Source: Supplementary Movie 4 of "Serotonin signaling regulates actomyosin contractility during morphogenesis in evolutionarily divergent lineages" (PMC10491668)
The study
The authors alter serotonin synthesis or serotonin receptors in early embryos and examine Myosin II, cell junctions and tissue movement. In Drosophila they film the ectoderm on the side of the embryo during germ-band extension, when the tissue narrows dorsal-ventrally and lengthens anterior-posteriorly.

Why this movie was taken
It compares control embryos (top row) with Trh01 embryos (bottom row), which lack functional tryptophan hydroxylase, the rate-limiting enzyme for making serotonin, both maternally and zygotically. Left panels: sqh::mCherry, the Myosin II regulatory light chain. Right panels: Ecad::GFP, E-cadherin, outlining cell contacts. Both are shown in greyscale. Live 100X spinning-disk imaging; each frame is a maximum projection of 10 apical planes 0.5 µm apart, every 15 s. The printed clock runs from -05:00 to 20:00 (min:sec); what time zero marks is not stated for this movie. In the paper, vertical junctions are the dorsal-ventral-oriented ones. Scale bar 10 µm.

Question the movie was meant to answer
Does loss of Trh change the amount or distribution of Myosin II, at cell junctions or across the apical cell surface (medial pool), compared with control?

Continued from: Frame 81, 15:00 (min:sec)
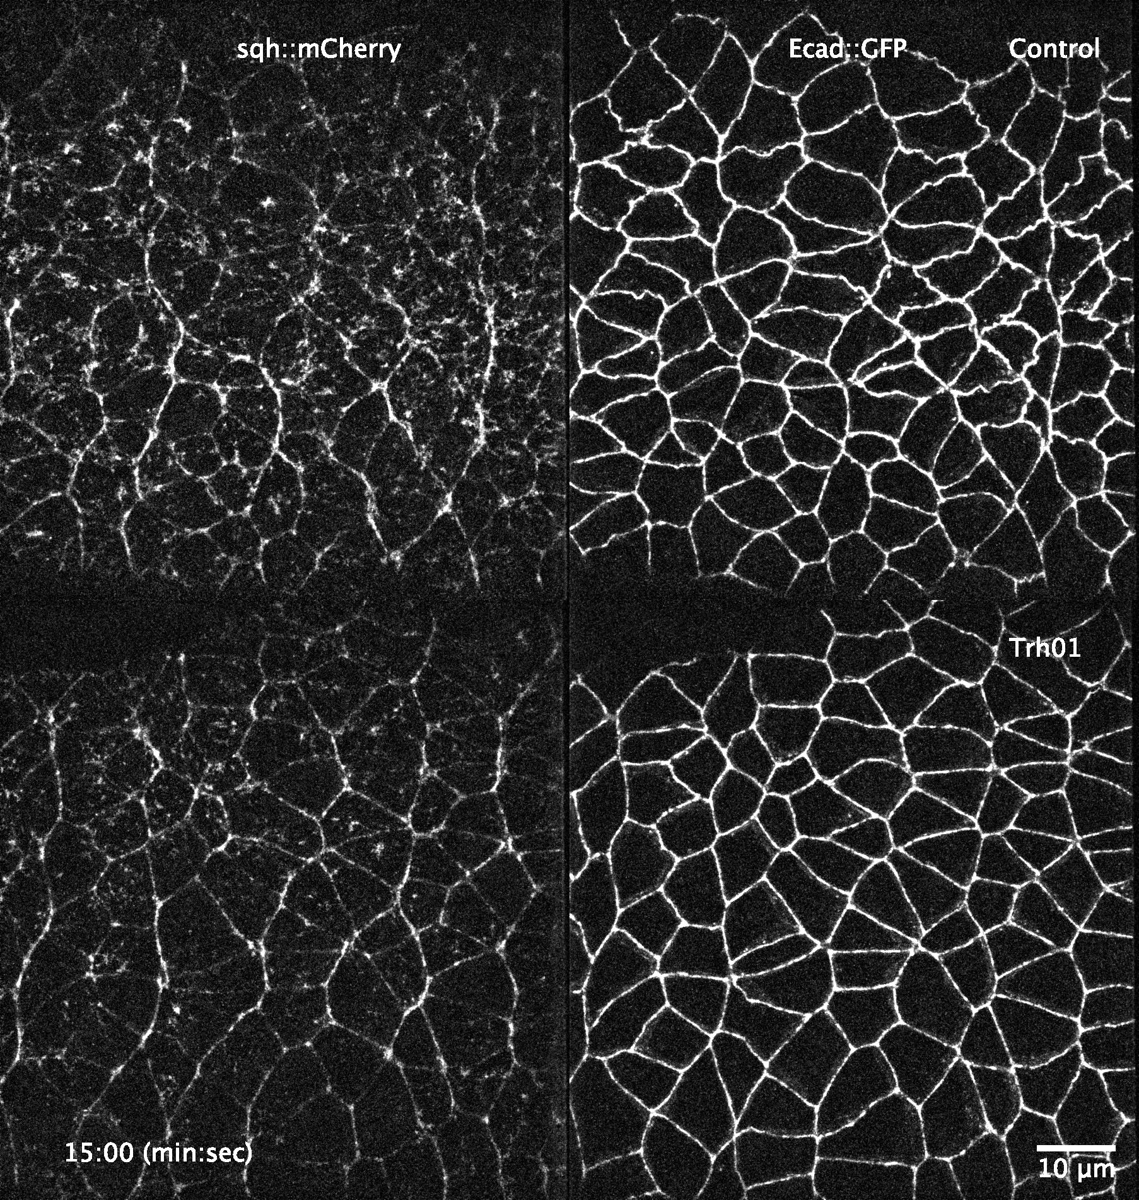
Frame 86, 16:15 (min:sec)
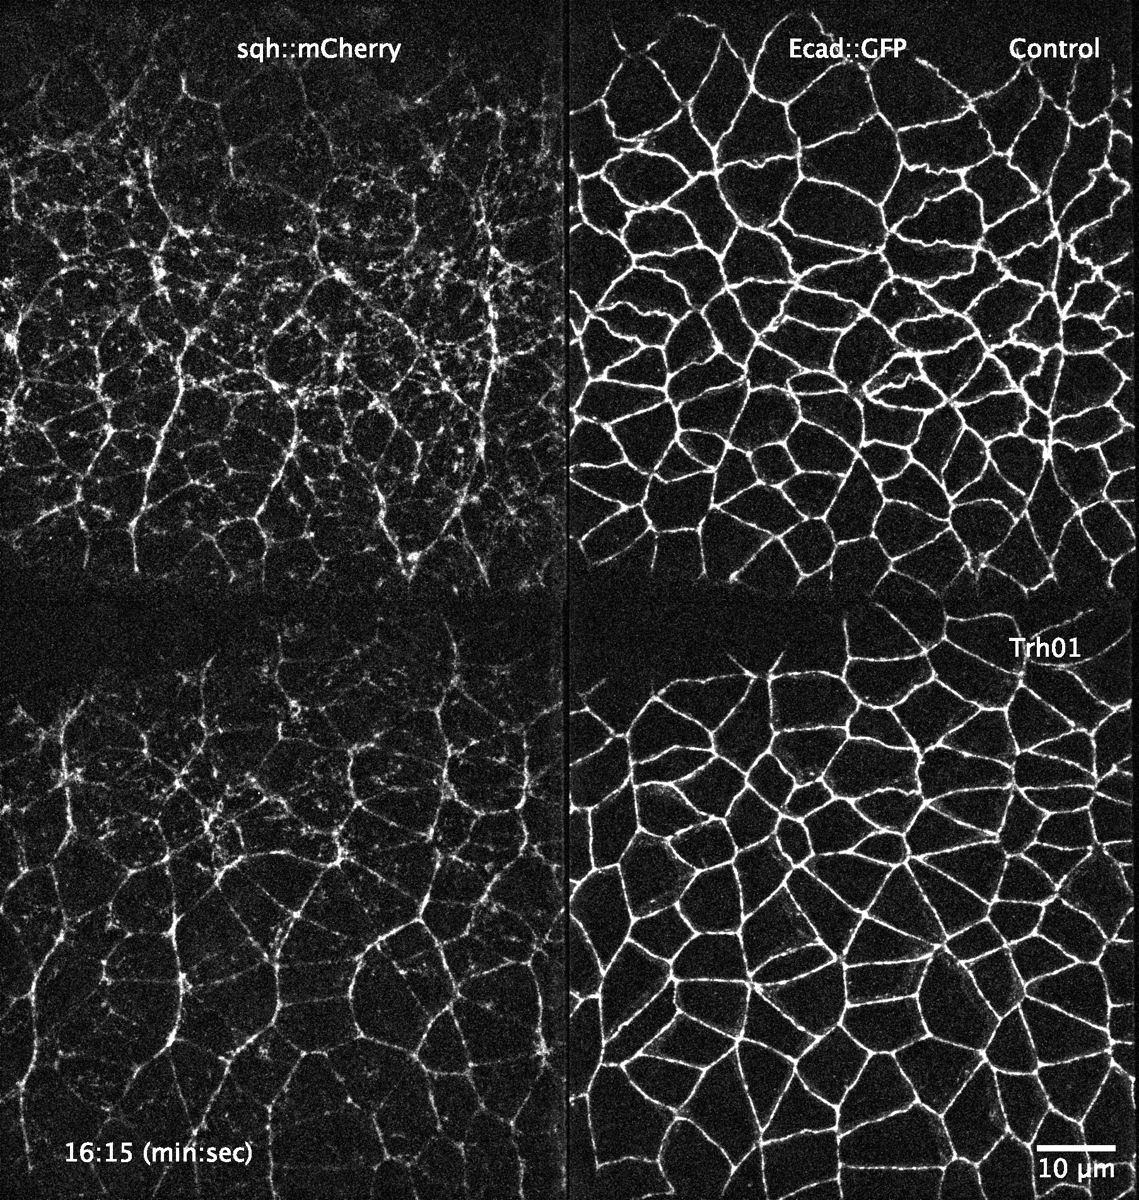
The Trh01 ectoderm keeps medial foci active over its dorsal cells but does not build a meshwork. Sqh speckles are most abundant toward the slower-moving end around 15:15–15:45, then thin there, while a cluster of speckles and short filaments occupies small dorsal cells nearer mid-field by 16:15. One small apex there narrows and stays small, and nearby E-cadherin contacts become kinked, as in earlier dorsal pulses. This supports residual contractility that remains coupled to adhesions, although neighbours may also compress the apex. Thin vertical cables persist. A new contact that opened dorsally lengthens to over 1.5 µm, so intercalation continues. The ventral Trh01 vertex I described as separating instead meets again nearly at one point by about 15:45, its wavy contact straightened, so it had not resolved.

The control medial network shifts from cells beside the long cable toward mid-field, where one small cell's outline crumples sharply by 16:15 next to a bright sqh focus, consistent with strong local pulling.

Tracked Trh01 contacts move about 2–3 µm along the anterior-posterior axis, against at most about 1 µm in the control, so flow speed again does not follow medial myosin level.

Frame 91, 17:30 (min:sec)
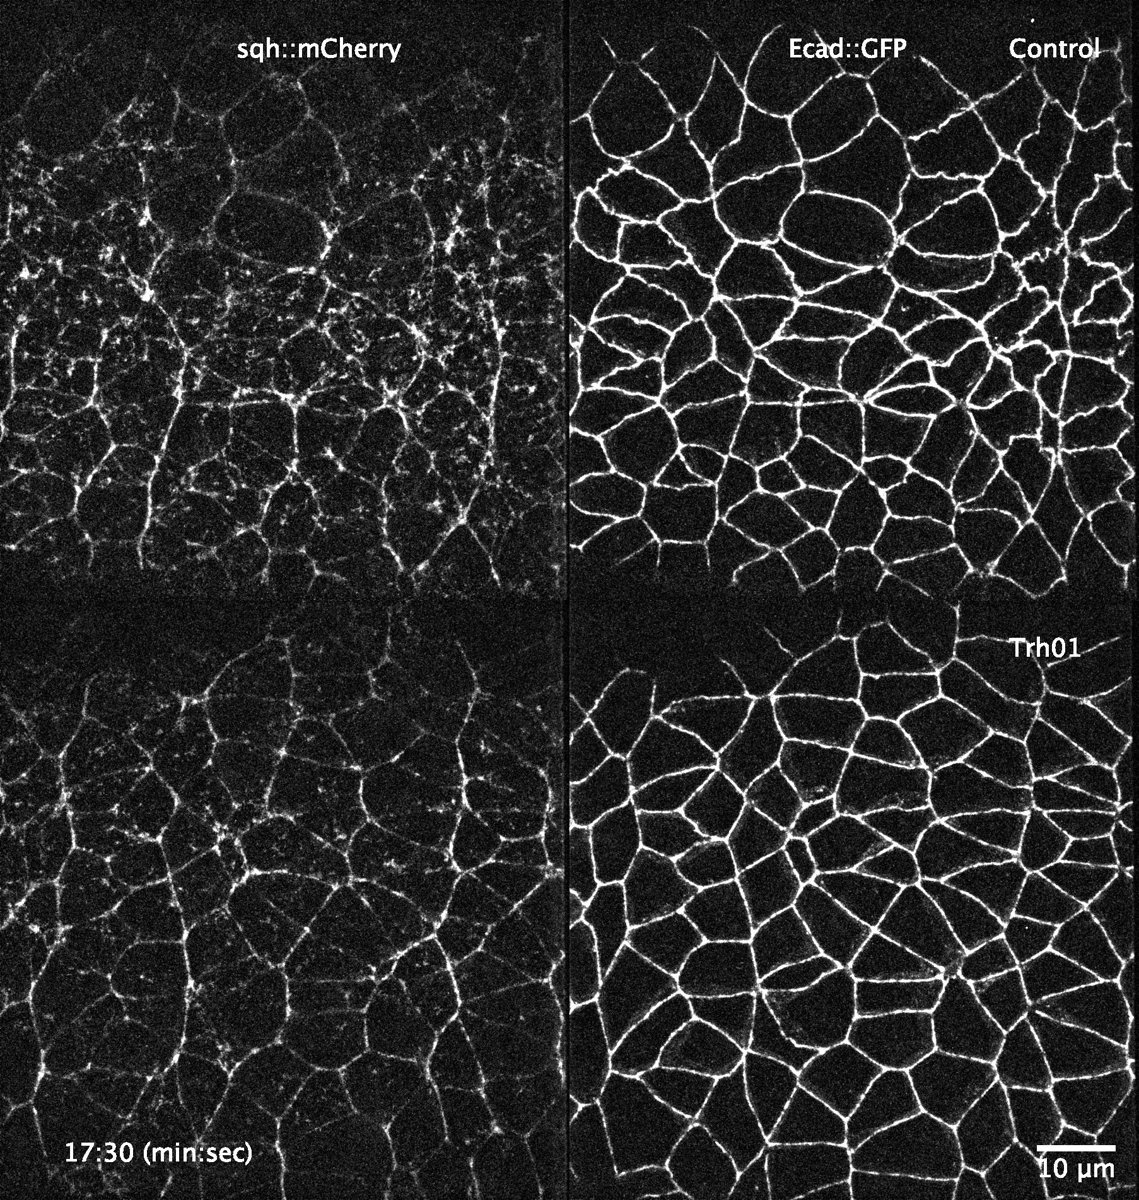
The control ectoderm moves its strongest contractility back beside the long vertical cable, while its dorsal apices lose medial myosin. Dense sqh foci gather near the cable as nearby dorsal E-cadherin contacts turn sharply zigzag, but foci over dorsal cells elsewhere become much sparser, so the medial network is no longer at its full extent. The small mid-field cell that crumpled at 16:15 smooths over about a minute but stays a narrow lens, so its outline relaxes without the apex clearly re-expanding. Myosin also lines one anterior-posterior-oriented mid-field contact, so recruitment is not confined to vertical junctions. A large dorsal cell meanwhile rounds into a smooth oval with few medial foci, its apex growing from about 70 to 85 µm², perhaps through apical relaxation or early mitotic rounding; no division is visible.

In Trh01, the dorsal pulse peaks around 16:45, breaks into scattered foci by about 17:00–17:15 and is sparse by 17:30. One small apex stays constricted, so shape recovery need not follow myosin loss immediately. The newest dorsal contact reaches about 3.4 µm, completing a neighbour exchange. Thin vertical cables persist, and dorsal vertices move about 2.5 µm ventrally, consistent with continued convergence.

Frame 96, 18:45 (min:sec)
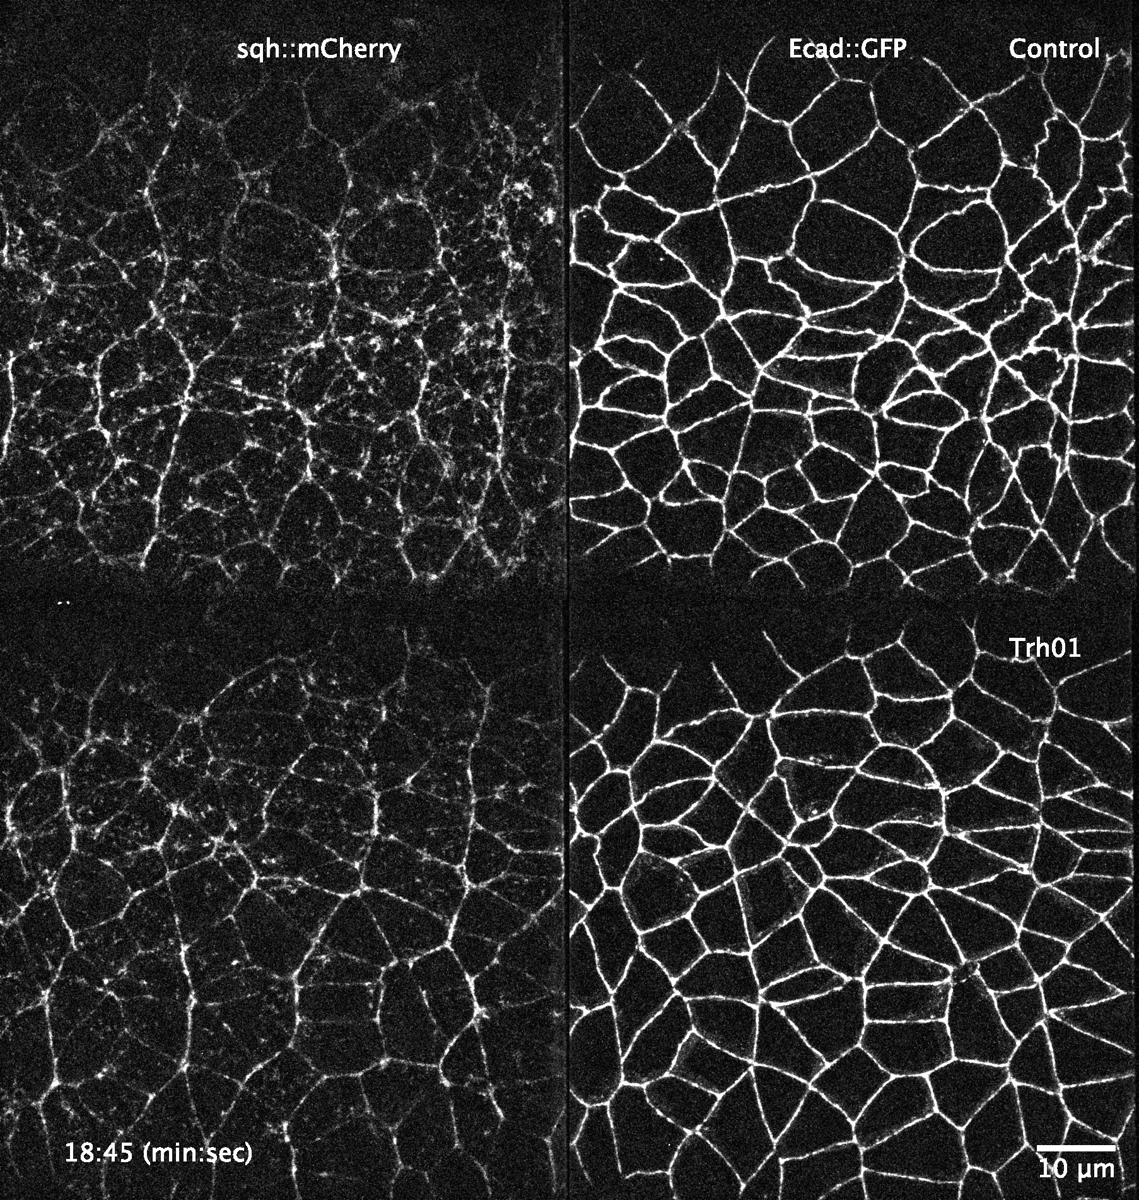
The control ectoderm keeps relocating its medial activity while the total declines. Sqh concentrates at one tip of a narrow, lens-shaped mid-field cell around 18:00–18:15, then weakens as the apex widens dorsal-ventrally and stays smooth. Narrowing there now looks reversible, probably through relaxation. Near the long vertical cable, dense sqh shifts toward more dorsal cells, whose E-cadherin contacts remain crumpled. A second large dorsal cell rounds into an oval, with sqh around its perimeter and few medial foci, and its apex grows from about 57 to 65 µm². Its oval neighbour also keeps enlarging, from about 85 to 91 µm², without dividing. Steady expansion of both fits early mitotic rounding or sustained apical relaxation rather than a pulse that reverses.

In Trh01, sqh redistributes among vertical cables: one dorsal stretch brightens from about 18:15, while others fade. Medial foci reappear over dorsal cells from about 18:00 and by 18:30 cover more apical area than in earlier Trh01 pulses, still without forming a mid-field meshwork like the control's; one small apex stays constricted. Dorsal vertices shift roughly 2 µm ventrally, against about 1 µm or less further ventrally, so convergence continues, perhaps aided by outside forces.

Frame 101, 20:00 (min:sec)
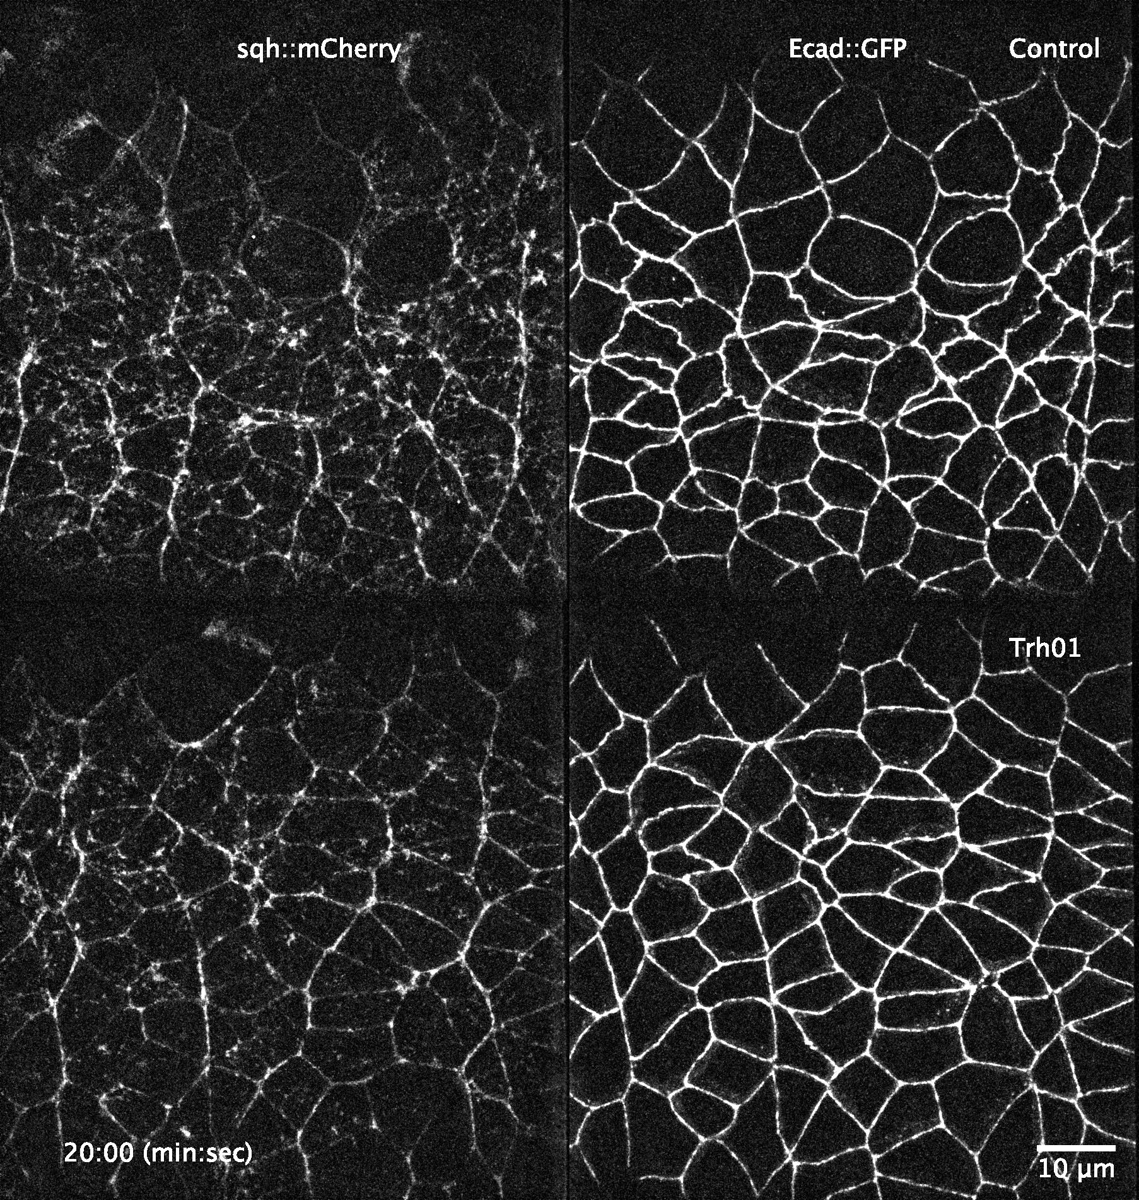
The control ectoderm keeps shifting its contractility as the movie ends, with a thinner medial network than mid-movie. Sqh thickens along an anterior-posterior-oriented mid-field contact, and medial foci remain plentiful mid-field and toward the slower-moving end, where dorsal E-cadherin contacts become more ragged, while most large dorsal apices are nearly empty. Beside the long cable, dorsal contacts partly smooth. The second oval dorsal cell enlarges to about 75 µm² while its neighbour holds near 92 µm²; early mitotic rounding is probable in both, with no division visible.

Trh01 gathers a compact sqh cluster over small mid-field cells by 20:00, as one apex narrows to a sliver and nearby contacts kink. Sqh also brightens, from about 19:30, beside a vertex with punctate E-cadherin, probably through local junctional recruitment. Dorsal vertices move about 2.5–3 µm ventrally in Trh01 and only about 1 µm in the control.

Across the movie, the Trh01 embryo keeps polarised cables, which brighten to near-control level, while its medial network stays much weaker and only slowly gains foci. This suggests serotonin synthesis amplifies mainly medial myosin recruitment, though one embryo per genotype cannot establish it.

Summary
The ventrolateral ectoderm converts Myosin II contractility into tissue shape change. Junctional myosin tensions vertical contacts, medial networks pull on junctions in pulses, and E-cadherin adhesions carry those forces between cells. At -05:00 sqh was already planar polarised in both embryos, fainter in Trh01. From about 00:00 the control built a medial meshwork, dense by 05:00, widest from about 06:00 to 13:00, and thinning after 16:15 as dorsal apices lost foci. Neighbouring regions pulsed out of phase (08:15–09:15), while nearby contacts crumpled and smoothed. Trh01 kept vertical cables, which brightened steadily, and mostly smooth contacts. Its medial pulses were small, but some coincided with kinked junctions or narrowed apices (11:30–13:15, 14:00–16:15, 20:00). Cells exchanged neighbours in both embryos: vertical contacts shrank to points and new, lasting contacts grew from them (control by 03:15, 08:15 and 11:15; Trh01 by 01:30, 07:15 and 17:30). Dorsal vertices generally moved ventrally more than ventral ones, as convergent extension requires. Control anterior-posterior flow was fastest early (about 3.5 µm per minute near 03:15) and nearly stalled from 13:30 to 18:45; Trh01 was slower at first but kept about 2 µm per minute until 16:15. Forces from outside the field probably contributed.

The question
Yes, in these two embryos, and mainly in the medial pool. Sqh foci cover roughly 2–3% of the control apical surface at first, about 8% from 06:30 to 13:00 and 4–5% at 20:00; in Trh01 they rise only from about 0.1% to 2%. Vertical junctional sqh is lower in Trh01 early, by about a quarter, but catches up: it is close to control by 16:15 and about equal at 20:00. Vertical contacts stay about 1.5 times brighter than transverse ones in both, so planar polarity is retained. Crisp, continuous E-cadherin argues against lost adhesion or poor focus. Control embryos in three sibling movies also mostly carry more medial foci than Trh01 does here, although one starts with few. The answer remains partial, because there is one embryo per genotype here and differences in stage, position, reporter level or display scaling could contribute; the movie does not test how serotonin acts.

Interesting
Control contacts crumple, and folds can outlast peak local sqh (10:15), while Trh01 contacts stay mostly smooth and straighter throughout. Pulses may shorten apices faster than membrane is removed; in fly amnioserosa, blocking endocytosis leaves contracting junctions ruffled [PMC6291457]. I am confident of the difference, not the cause. Laser ablation, a membrane marker and endocytosis inhibition would separate tension from excess membrane.

Trh01 keeps flowing, converging and exchanging neighbours with little medial myosin, and from 13:30 flows faster than the control. Polarised junctional myosin or pull from neighbouring tissues may suffice, or Trh01 may simply run later. I am moderately sure, since stage and position are unmatched. Stage-aligned tracking in several embryos, with the posterior midgut mechanically isolated, would test this.

Two large dorsal control cells with few medial foci round up and enlarge steadily from 13:45 to 20:00, from about 51 to 92 and 33 to 75 µm², and a large, sparse apex borders Trh01 dorsally at 20:00. This is probably early mitotic rounding, though sustained apical relaxation is possible. I am unsure, because no division is visible. A histone or tubulin marker, longer filming and mitosis-blocked *string* embryos would distinguish them.

